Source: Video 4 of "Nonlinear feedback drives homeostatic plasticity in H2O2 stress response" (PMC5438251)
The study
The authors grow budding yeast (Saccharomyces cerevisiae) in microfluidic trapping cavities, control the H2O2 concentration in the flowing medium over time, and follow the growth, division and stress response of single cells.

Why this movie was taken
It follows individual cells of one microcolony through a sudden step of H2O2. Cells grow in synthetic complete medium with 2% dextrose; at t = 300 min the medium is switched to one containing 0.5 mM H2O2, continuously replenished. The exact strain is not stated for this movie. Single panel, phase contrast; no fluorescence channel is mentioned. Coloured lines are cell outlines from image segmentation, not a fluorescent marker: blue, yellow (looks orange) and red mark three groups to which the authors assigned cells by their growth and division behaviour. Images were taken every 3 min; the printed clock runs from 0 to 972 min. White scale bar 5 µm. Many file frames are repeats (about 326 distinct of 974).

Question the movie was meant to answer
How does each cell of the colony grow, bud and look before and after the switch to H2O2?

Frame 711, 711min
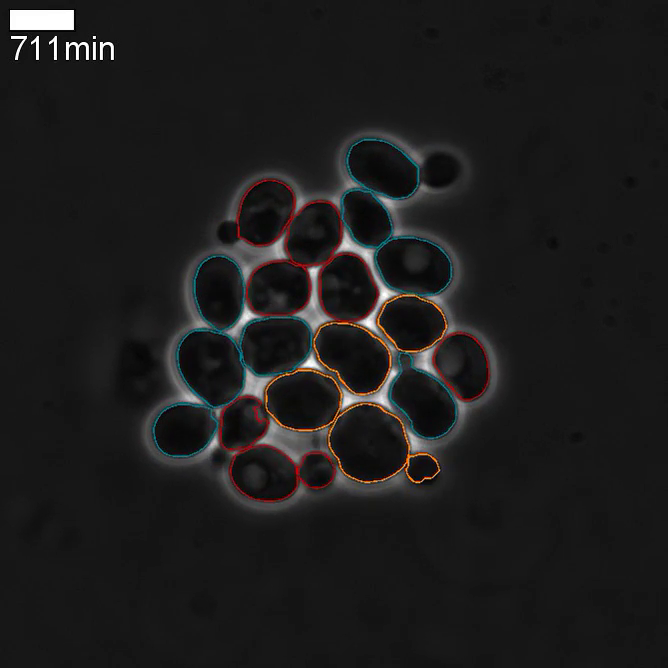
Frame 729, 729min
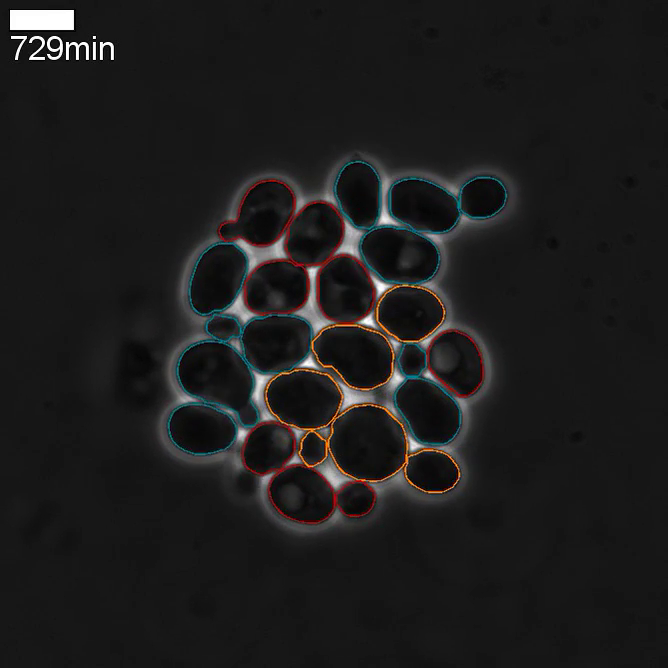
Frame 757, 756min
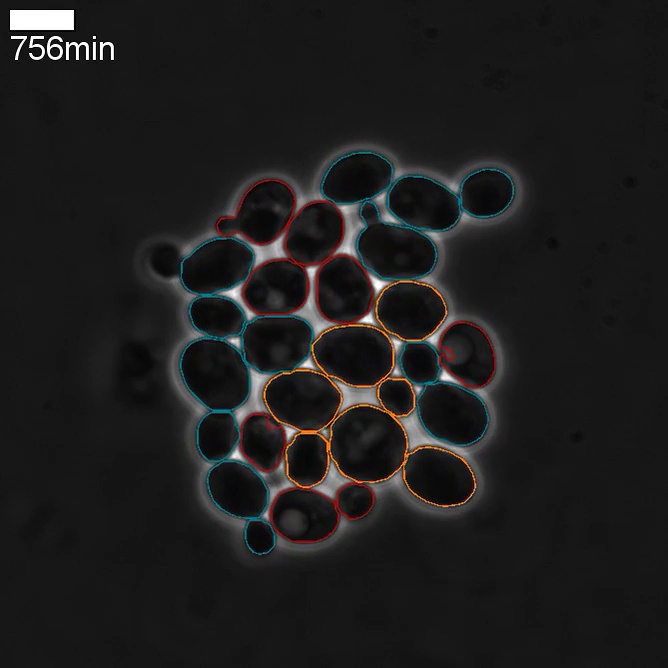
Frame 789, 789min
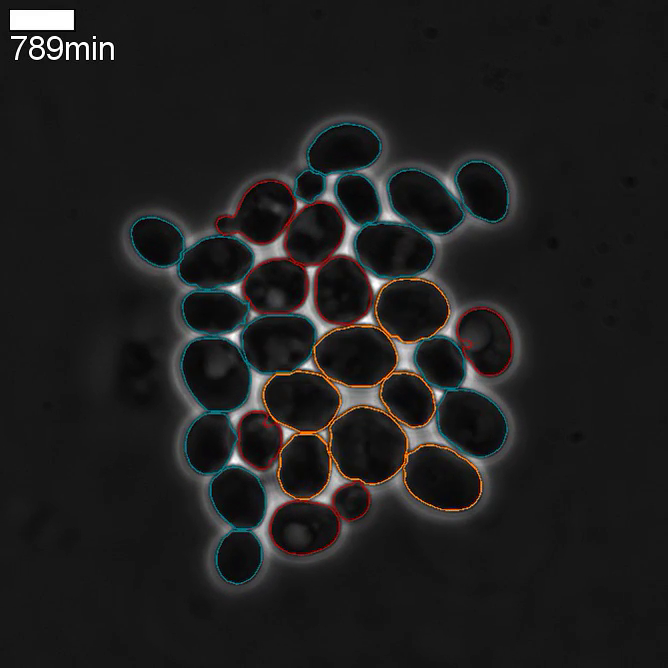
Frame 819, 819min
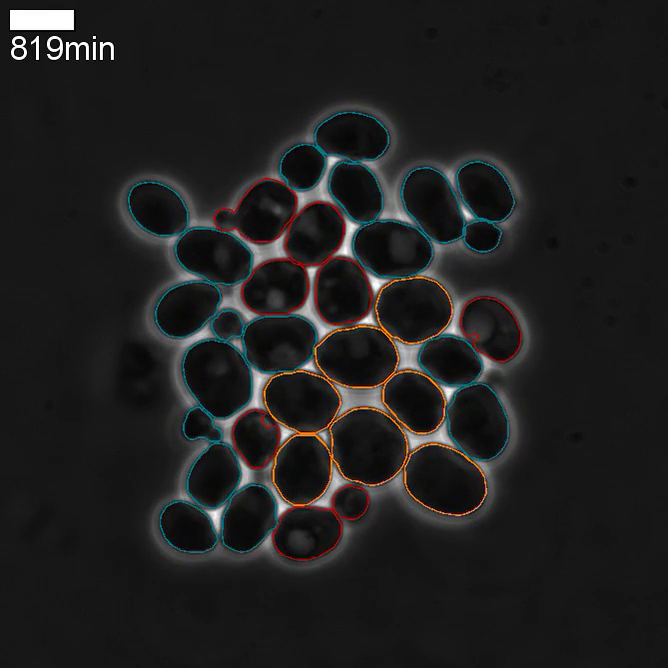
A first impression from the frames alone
The slow-budding state seems to pass to daughters, so the two recovering states breed true. Frames: daughters of first-group cells bud soon, one about 105 min after its own emergence. Two daughters of second-group cells show a first outgrowth only about 255-265 min after theirs, and the third shows none by the end. This rests on timing, not just on the authors' labels, which may follow lineage. All share the same medium. Inference: a stable difference, such as antioxidant set-point, persistent damage, aggregates or mitochondrial loss, may be inherited. Alternatively the second-group pairs never divided, and the delay is one shared block.

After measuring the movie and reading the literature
Slow buds look undivided, not an inherited state
Three yeast cells slowed by hydrogen peroxide carry buds that also seem slow, but these buds are most likely still attached to mothers stuck in the same cell-cycle block, so the movie does not show a slow state passing to a new generation.

The test the inheritance claim needs is whether slow daughters ever became separate cells. Video 4 cannot answer: phase contrast only, no nuclear or septum marker.

The delay is real but small in number. In one colony, 3 of 3 scorable orange buds, appearing near 696, 714 and 736 min, go about 260, 245 and over 235 min before any outgrowth of their own. Blue daughters take about 85-150 min, about 110 in one checked in the movie.

The mothers change the meaning. None of the 3 orange mothers rebuds either, although a blue cell rebuds every 81-97 min. Mother 37 had grown since the step; it stops when its bud appears, at 23.7 um2, and is 23.8 at the end, while the bud reaches 32. The other two pairs grow likewise, with slight gains in the mother. Mother and bud behaving as one stalled budded cell is the simplest account. Flat mothers alone prove nothing, as large blue ones are flat too.

Video 2, with labelled nuclei at 0.4 mM, shows that such pairs exist. In two measured pairs all nuclear signal sits in one half (45k-94k against 0) while the bud is mother-sized; in one the nucleus slides into the bud without dividing, and stays single about 260 min after budding. A third pair looks the same by eye. Against my reading, at least two other stalled pairs did divide; one gave two enlarged cells that rebudded within about an hour. So division is possible, though that pair did not hand on slowness. An automatic nuclear count failed.

Both late outgrowths in Video 4 point away from the mother, 11 and 18 degrees off the axis. Blue daughters' buds lay 79-174 degrees off it in 9 of 9 automatic events, but some assignments are wrong, so this is only weak support for renewed tip growth of an attached bud.

The source paper plots this colony's pedigree and volumes, names 'an extended budded period', and links the class to Rnr3 and Ddc2 signals. Its Trx2 data show antioxidant induction like adapted cells, against a weak set-point. Checkpoint activation in these very cells is inferred.

Open: whether pair 1/37 divided before 700 min and then arrested twice, as telomere-damaged lineages do. One pair is too few, and the other orange pair was not synchronous. Verdict: delay correct, inheritance unsupported, shared block likely and already published.

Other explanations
1) Pairs divided after the 700-740 min budding and both products arrested again on persisting damage: about 15%. For: nothing excludes division in Video 4; pair 1/37 rebudded within about 20 min (697 and 711-717) and both stalled again. Against: 0 of 3 mothers rebudded; the one enlarged pair seen to divide in Video 2 resumed cycling at once (nucleus in new bud by about 520-530) instead of stalling.
2) Stable heritable slow state (antioxidant set-point, aggregates, mitochondrial loss): about 5%. For: colour and delay are concordant in 3 of 3 pairs, but that equals a shared block. Against: normal volume growth in this class; Trx2-GFP induced as in adapted cells, low signal in 0% of 170, which argues against a weak antioxidant response. Aggregates and mitochondria untested.
3) Lineage effect from before the step, or colours following lineage: about 4%. Against as a cause: orange cells 1 and 27 gave blue daughters 26 and 32, and red cell 2 gave blue 35. Colours of cells born after 700 all match the mother, so they are not independent evidence.
4) Tracking or focus error: about 1%. Outlines can lag by about 40 min (42's bud: seen 677, drawn 714), too little to make 250 min.

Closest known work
Nearest: PMC5438251 (source, opened): same colony and same delay plotted, assigned to DNA-damage arrest in an extended budded period; no inheritance analysis.
PMC4503340 (Xu 2015, opened): telomerase-negative yeast; sister cycle durations correlate (r=0.97 type A, 0.73 type B) and long cycles recur with a Mec1/Sml1-dependent memory. Same: damage-linked slow cycles shared by sisters. Differs: telomere damage, tracked divisions.
PMC8502270 (opened): successive prolonged arrests depend on adaptation to DNA damage. Differs: telomere damage.
PMC11630823 (opened): double-strand breaks hold cells large-budded in G2/M for 12-15 h. Differs: enzyme-made breaks.
PMC4557116 (abstract only): slow-growing cells show a DNA damage response; no lineages in the abstract.
Left as new: only the late far-pole outgrowths (2 cells, last 20 min) and the unproven second arrest.

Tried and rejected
Automatic count of one-nucleus cells across Video 2: failed, outlines closed for only 1-6 cells per frame; not used. Blue bud-site control: kept only as weak support because of wrong parent assignments. Flat mother area and fixed angle as proof of attachment: rejected. Author colours as evidence of inheritance: rejected. Automatic blue budding intervals: tracks broken; pedigree read by eye. Searches for peroxide-specific inheritance of slow cycling: no direct match.

